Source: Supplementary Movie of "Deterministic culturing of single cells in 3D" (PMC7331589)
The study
The authors pick individual cancer cells with a glass capillary, place each one on its own small island of methacrylated type I collagen in a culture dish, and follow what grows from it. They use mainly MCF-7 (luminal A breast cancer) cells, and also Caco-2 and MDA-MB-231 cells.

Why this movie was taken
It tests the retrieval step of the method. A multicellular tumor grown on top of a collagen island was treated with collagenase for 20–30 min to partly digest the island surface, then approached under a microscope with a manually controlled glass tip of about 150 µm diameter connected to a syringe. The view is transmitted light, with no fluorescent marker; the orange-brown tint is not a stain. It is a single panel. The dark-rimmed object at the left edge is presumably the glass tip. The cell line is not stated for this movie; MCF-7 is likely. The frame interval and elapsed time are not given, and many frames are repeats. Scale bar 100 µm.

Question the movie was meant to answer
How does a tumor on a collagen island respond when one tries to retrieve it with a glass tip after collagenase treatment?

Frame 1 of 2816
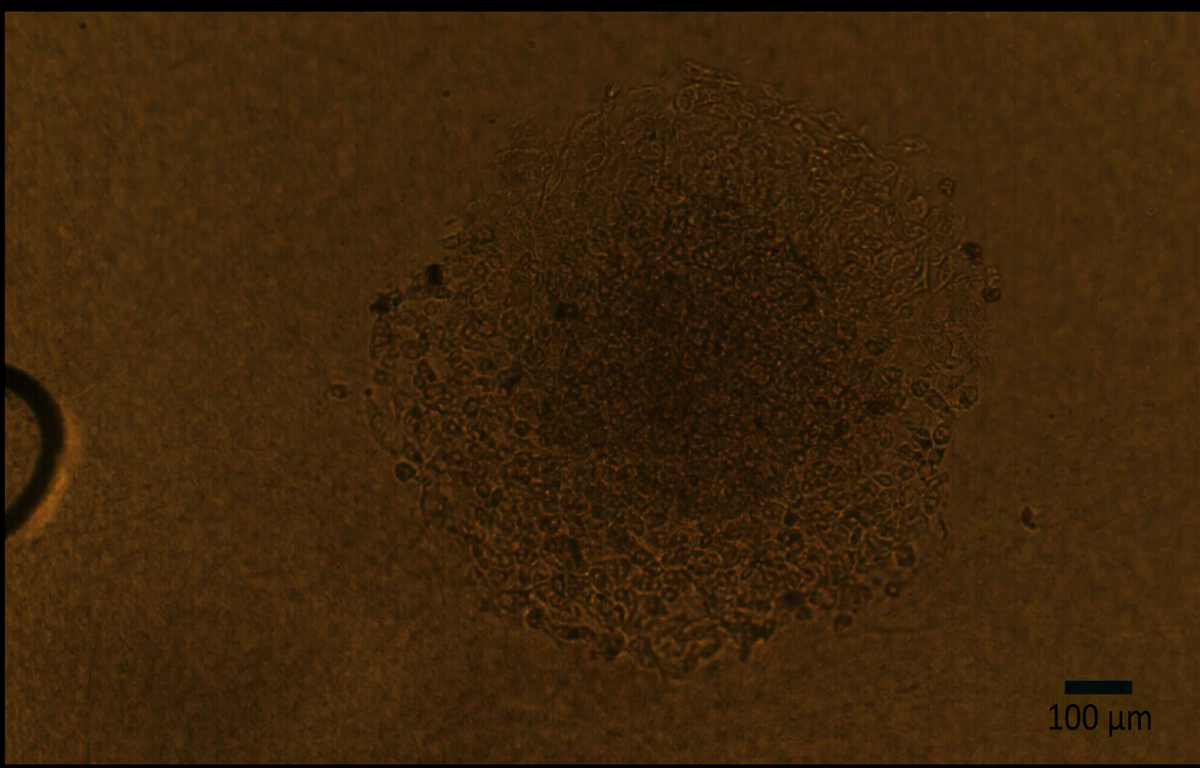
The tumor is a single cohesive colony of cancer cells, probably MCF-7 and probably clonal given how the method seeds its islands, still resting on collagen and not yet disturbed by the tip. It is roughly 0.9 mm across. Its centre absorbs and scatters the most light, which suggests that cells are stacked several layers deep there. Toward the margin it thins enough to resolve individual cells, polygonal and packed along one side, flatter and more elongated along the opposite side.

Two kinds of attachment hold such a colony in place. In luminal breast cancer cells, E-cadherin junctions and desmosomes bind neighbours together, while integrins, chiefly α2β1, grip type I collagen. Collagenase cuts the collagen fibrils but largely spares cadherins, so it should loosen the colony from its base while leaving the cells joined. The approaching glass tip tests which bond gives way first: whether the tumor peels off whole, tears, or stays anchored.

For now the margin is continuous and has not curled or retracted, so any digestion has not visibly freed the tumor. The rounded, dark cells along the rim and the few lying apart are probably weakly attached or dying, though enzyme treatment could also have rounded them. The tip remains a few hundred micrometres away.

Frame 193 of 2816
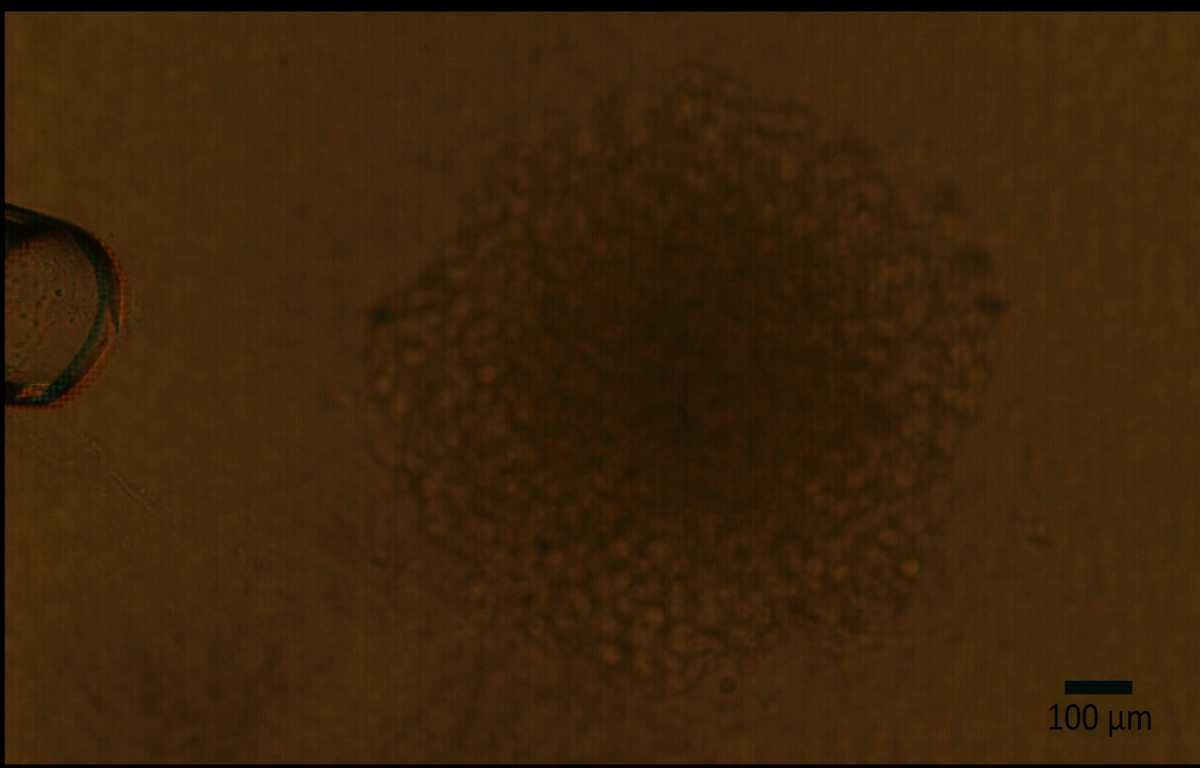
The tumor stays anchored and whole while the tip is repositioned beside it, still more than 300 µm from its margin. The colony keeps its outline and its place, and the dark cells on the rim nearest the tip and on the opposite rim have not moved. Its cells look blurred only because the focus shifted to the tip's level, so this is not swelling or dissociation.

The tip has so far tested the attachment very little. Its movement stirs the medium at most weakly, and the colony neither drifts nor rocks. Even the isolated cell beyond the far margin appears to stay put. Enough integrin–collagen contacts therefore probably survive the partial digestion to resist such gentle flow, though a loosened colony could also simply rest there under its own weight. Only direct pushing or suction will separate these possibilities. Faint streaks near the tip might be collagen fibres or creases in the softened surface, but their identity is uncertain.

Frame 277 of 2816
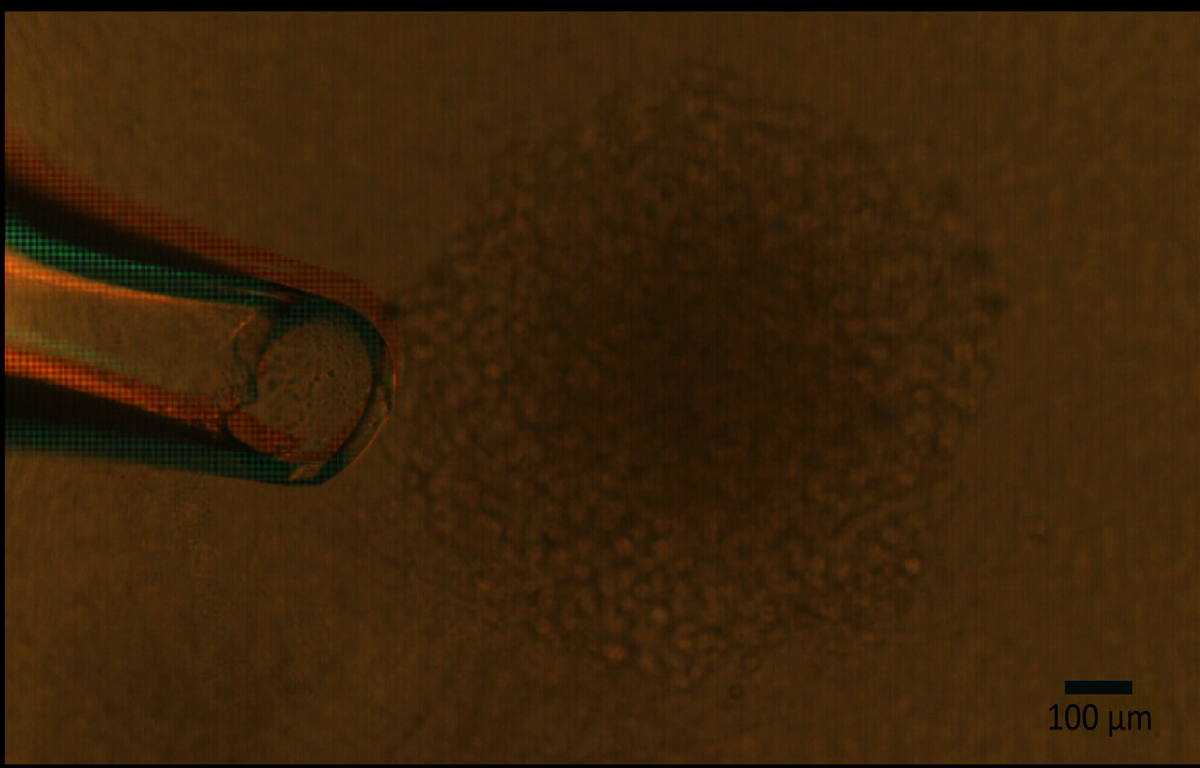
The tumor holds together but is slightly squeezed as the tip advances about 400 µm to its near margin and lingers there. Once the glass arrives, the nearest cells lie about 10–15 µm farther from it, those in mid-colony about 4–7 µm, and those at the far margin only 1–3 µm. The shift persists while the tip stays. The tissue has therefore been compressed along the line of push rather than moved as a block, and no edge buckles, tears or lifts.

The surface texture of the island beside the colony moves as well, by roughly 10–20 µm near the glass and hardly at all around the isolated cell beyond the far margin. Because tumor and island shift by similar amounts at similar distances, the colony has probably not slid over its base; the softened gel strains and carries it along. Surviving integrin–collagen contacts would explain this, although simple friction would look the same. The tip is sharp while the cells are blurred, so the two probably sit at different heights, and some of the push may reach the cells through the gel rather than by direct contact. Neither the cell–cell junctions nor the attachments to the base have visibly failed under this small load.

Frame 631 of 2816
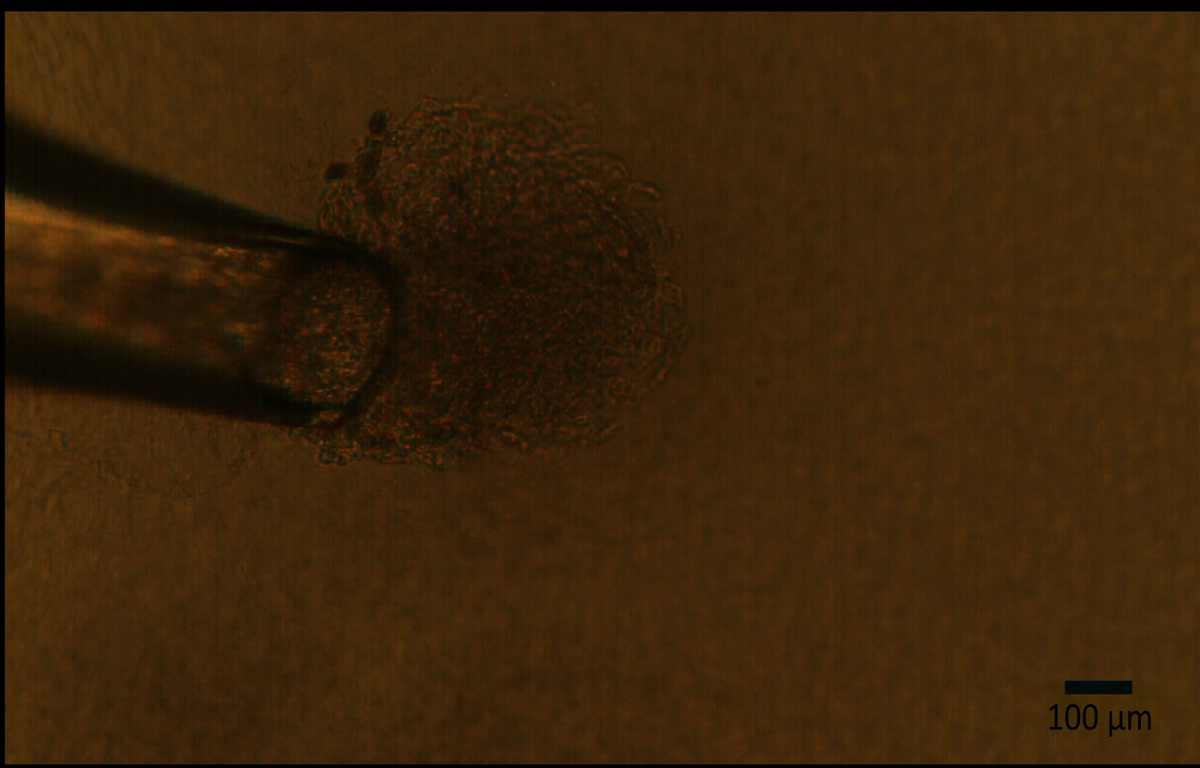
The tumor is first dented by the tip, then comes off its collagen in one piece and is drawn into the glass, almost certainly by suction. As the tip presses closer, the dark rim cell beside it ends about 40 µm from its starting place, mid-colony cells 10–15 µm and the far margin only 5–10 µm. The tissue takes this local compression without tearing or being pushed off its base. It then gives way between two successive recorded images: its far margin jumps about 260 µm toward the mouth, goes on more slowly to a total of about 470 µm, and dense mottled tissue fills the lumen. No obvious cell patch remains where the colony lay, though a few out-of-focus cells could be missed.

Cell–cell junctions therefore outlasted the bond to the base. Pull at the mouth reached the far rim without a visible tear, as expected if collagenase spares cadherins. The part outside has also narrowed from about 930 to 550 µm, so the sheet is probably folding and bunching; recoil of actomyosin tension once integrin anchorage was lost could contribute. Whatever grip made the tumor follow its gel under a push did not withstand suction. Whether integrins let go or a softened collagen layer came away too is unclear.

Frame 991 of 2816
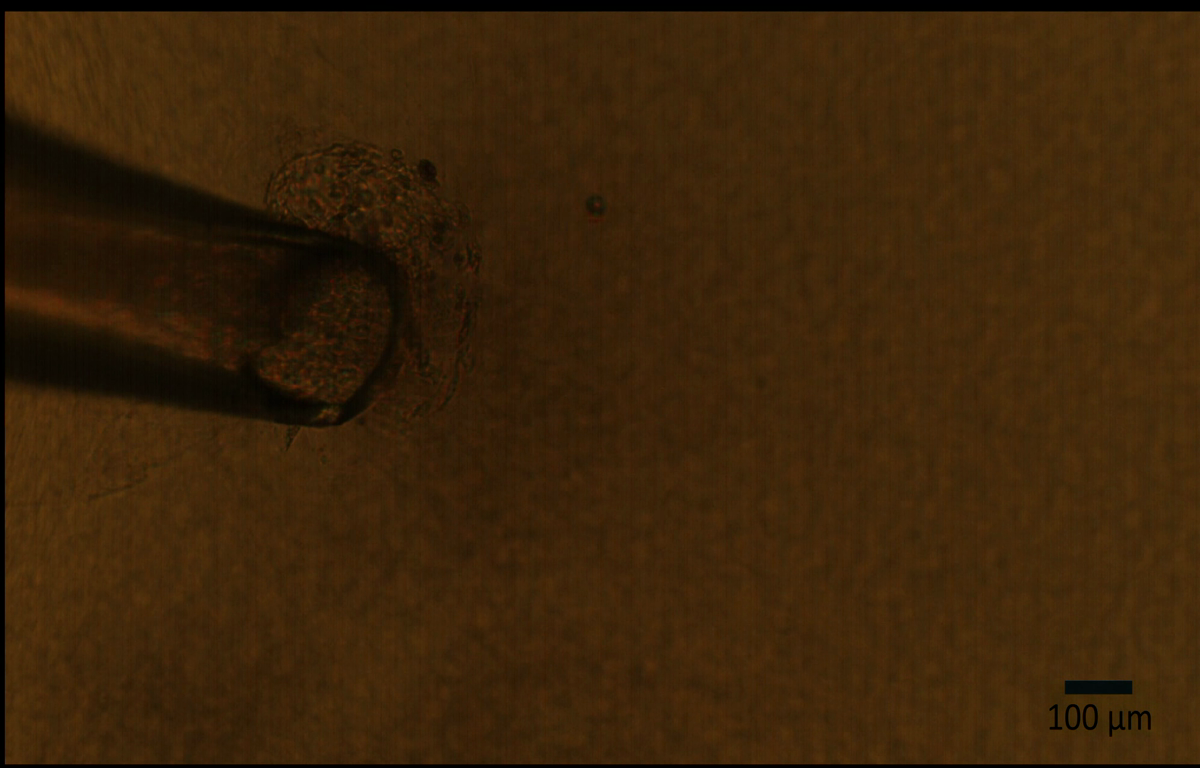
The tumor keeps feeding into the tip as a connected tissue, but ever more slowly. Its far margin advances about 300 µm, with its pace falling to roughly a third, while the lumen darkens as tissue packs it. A free particle, probably a cell or debris from outside the view, drifts past several times faster than the margin now moves, so the medium is still flowing. The tumor itself probably meets resistance from wall friction and from cells having to deform and rearrange to pass a narrow mouth.

Entry is uneven. The flap on one side of the tip has nearly gone in, while a lobe still bulges on the other. The dark rim cell travels around that lobe toward the mouth, suggesting that the tissue swings or rolls inward, pulled by neighbours through their junctions. No fragment visibly breaks away, and the newly uncovered ground shows no cells, which strengthens the case for clean whole-colony detachment.

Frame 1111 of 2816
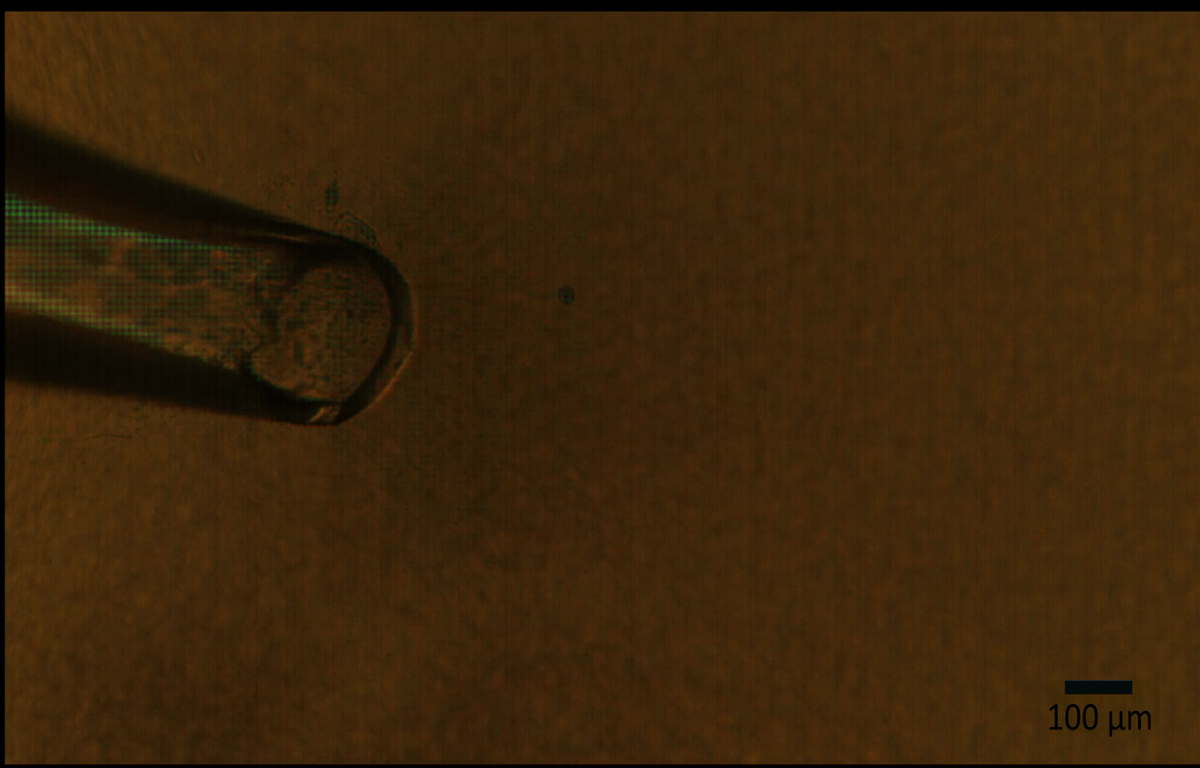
The tumor is almost entirely inside the tip, and its last part enters in two steps. The collar of tissue around the mouth goes first, disappearing about halfway through the interval. The side lobe at first only narrows, then collapses quickly from a broad cap to a thin tongue beside the glass. Speeding up at the end fits a falling load: less tissue has to fold and squeeze through, while the part already inside probably hauls the rest in through intact junctions.

The dark rim cell shows the weak spot. It rides with the shrinking lobe, but ends up beside the outer wall of the tip, near a faint arc of material, so a small remnant may be trailing or may have detached. No cell trail is visible on the uncovered ground. The free particle drifts mostly across the mouth rather than into it, so flow outside looks weak, and traction through the tissue probably matters more than medium sweeping cells in. The lighter, gridded lumen is largely a recording artefact, not evidence of emptying.

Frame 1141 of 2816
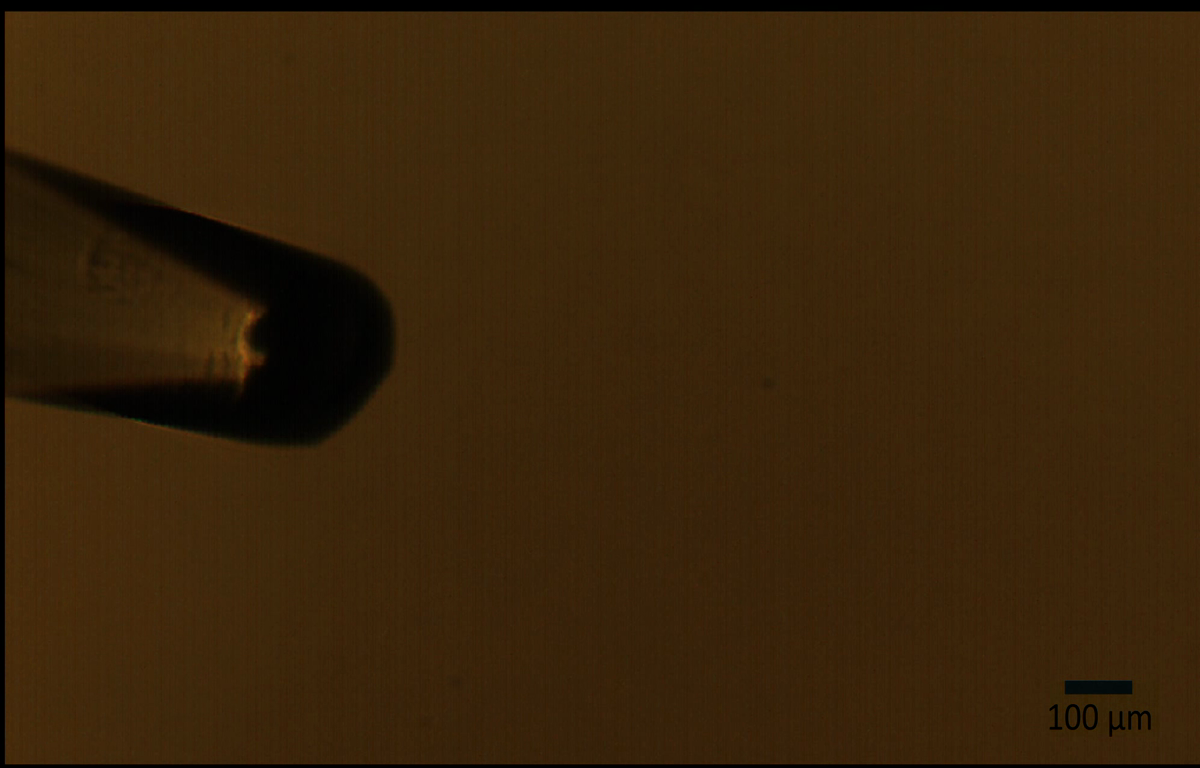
The tumor has now probably been lifted away from the collagen inside the tip, so its cells depend on one another rather than on the matrix for support. The island texture blurs abruptly while the mouth stays in nearly the same place in view, as expected if the tip is raised and focus follows it. A broad shadow then flanks the shaft, and later the mouth turns almost black. Passage through the liquid surface, with stronger refraction at the glass–air boundary or a meniscus, would explain both, so the darkness should not be read as denser packing or cell death. The changes come in sudden steps, so cuts in the recording are possible.

The tissue itself can no longer be followed. A faint mottled patch about 400 µm behind the mouth may be part of it, but intactness and viability cannot be judged. The rim cell beside the glass is also lost from view, leaving open whether it came along or stayed behind.

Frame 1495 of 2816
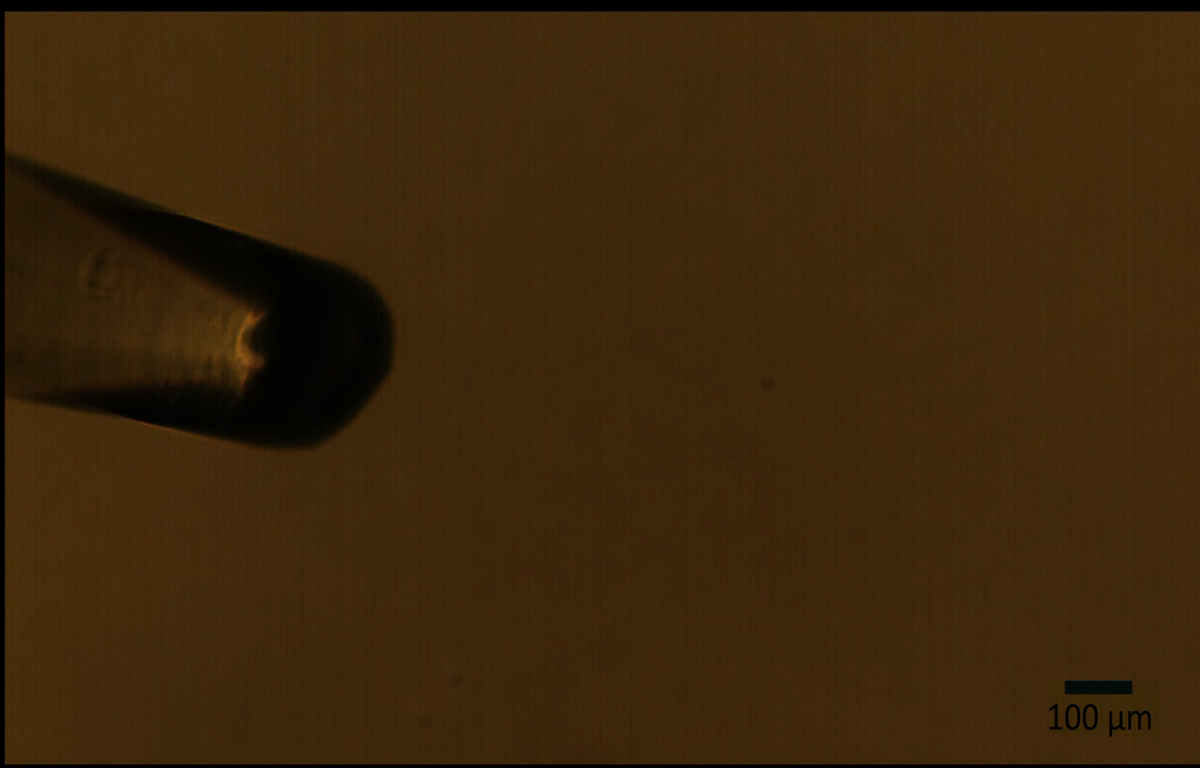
The tumor shows no visible change while the tip is held still, probably in air with its load inside. The faint mottled patch behind the mouth stays in place and nothing emerges from the opening, so there is no sign that suction or outflow is still moving the contents. This is weak evidence of stable holding, because the recording contains many repeated frames.

The patch is only about 80–100 µm wide, far smaller than the original colony. If it is tissue at all, it is probably just a visible part, with the rest hidden by the dark glass or lying farther up the shaft. The scalloped bright border just behind the mouth is the jagged back edge of the glass opening, already present before uptake, so its constant shape says nothing about the cells. Actomyosin could be rounding and compacting the detached tissue out of sight, but its shape, intactness and viability cannot be judged until it is released.

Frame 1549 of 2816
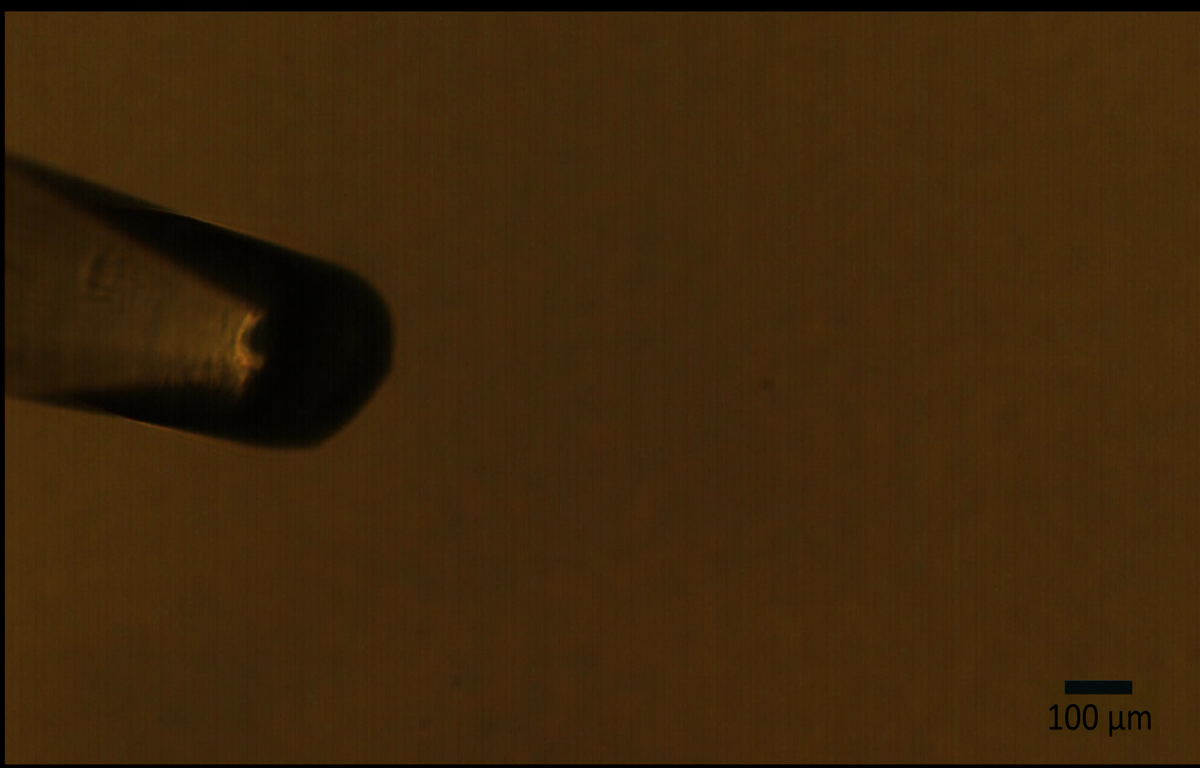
The tumor still shows no visible response while it is held in the tip. The faint patch behind the mouth and the scalloped border beside it keep their place and shape, and no cell or fragment leaves the opening. Any suction has therefore probably stopped, with the contents at rest, though repeated frames could also produce this stillness, so it says little about how stable the tissue is.

The small dark spot away from the tip also stays fixed, so it is more likely dirt in the optical path or on the dish than a shed cell, which would be expected to drift if suspended in medium. Whether the cell–cell junctions survived the squeeze through the mouth, and whether the cells are alive, remains untested until the tissue is released.

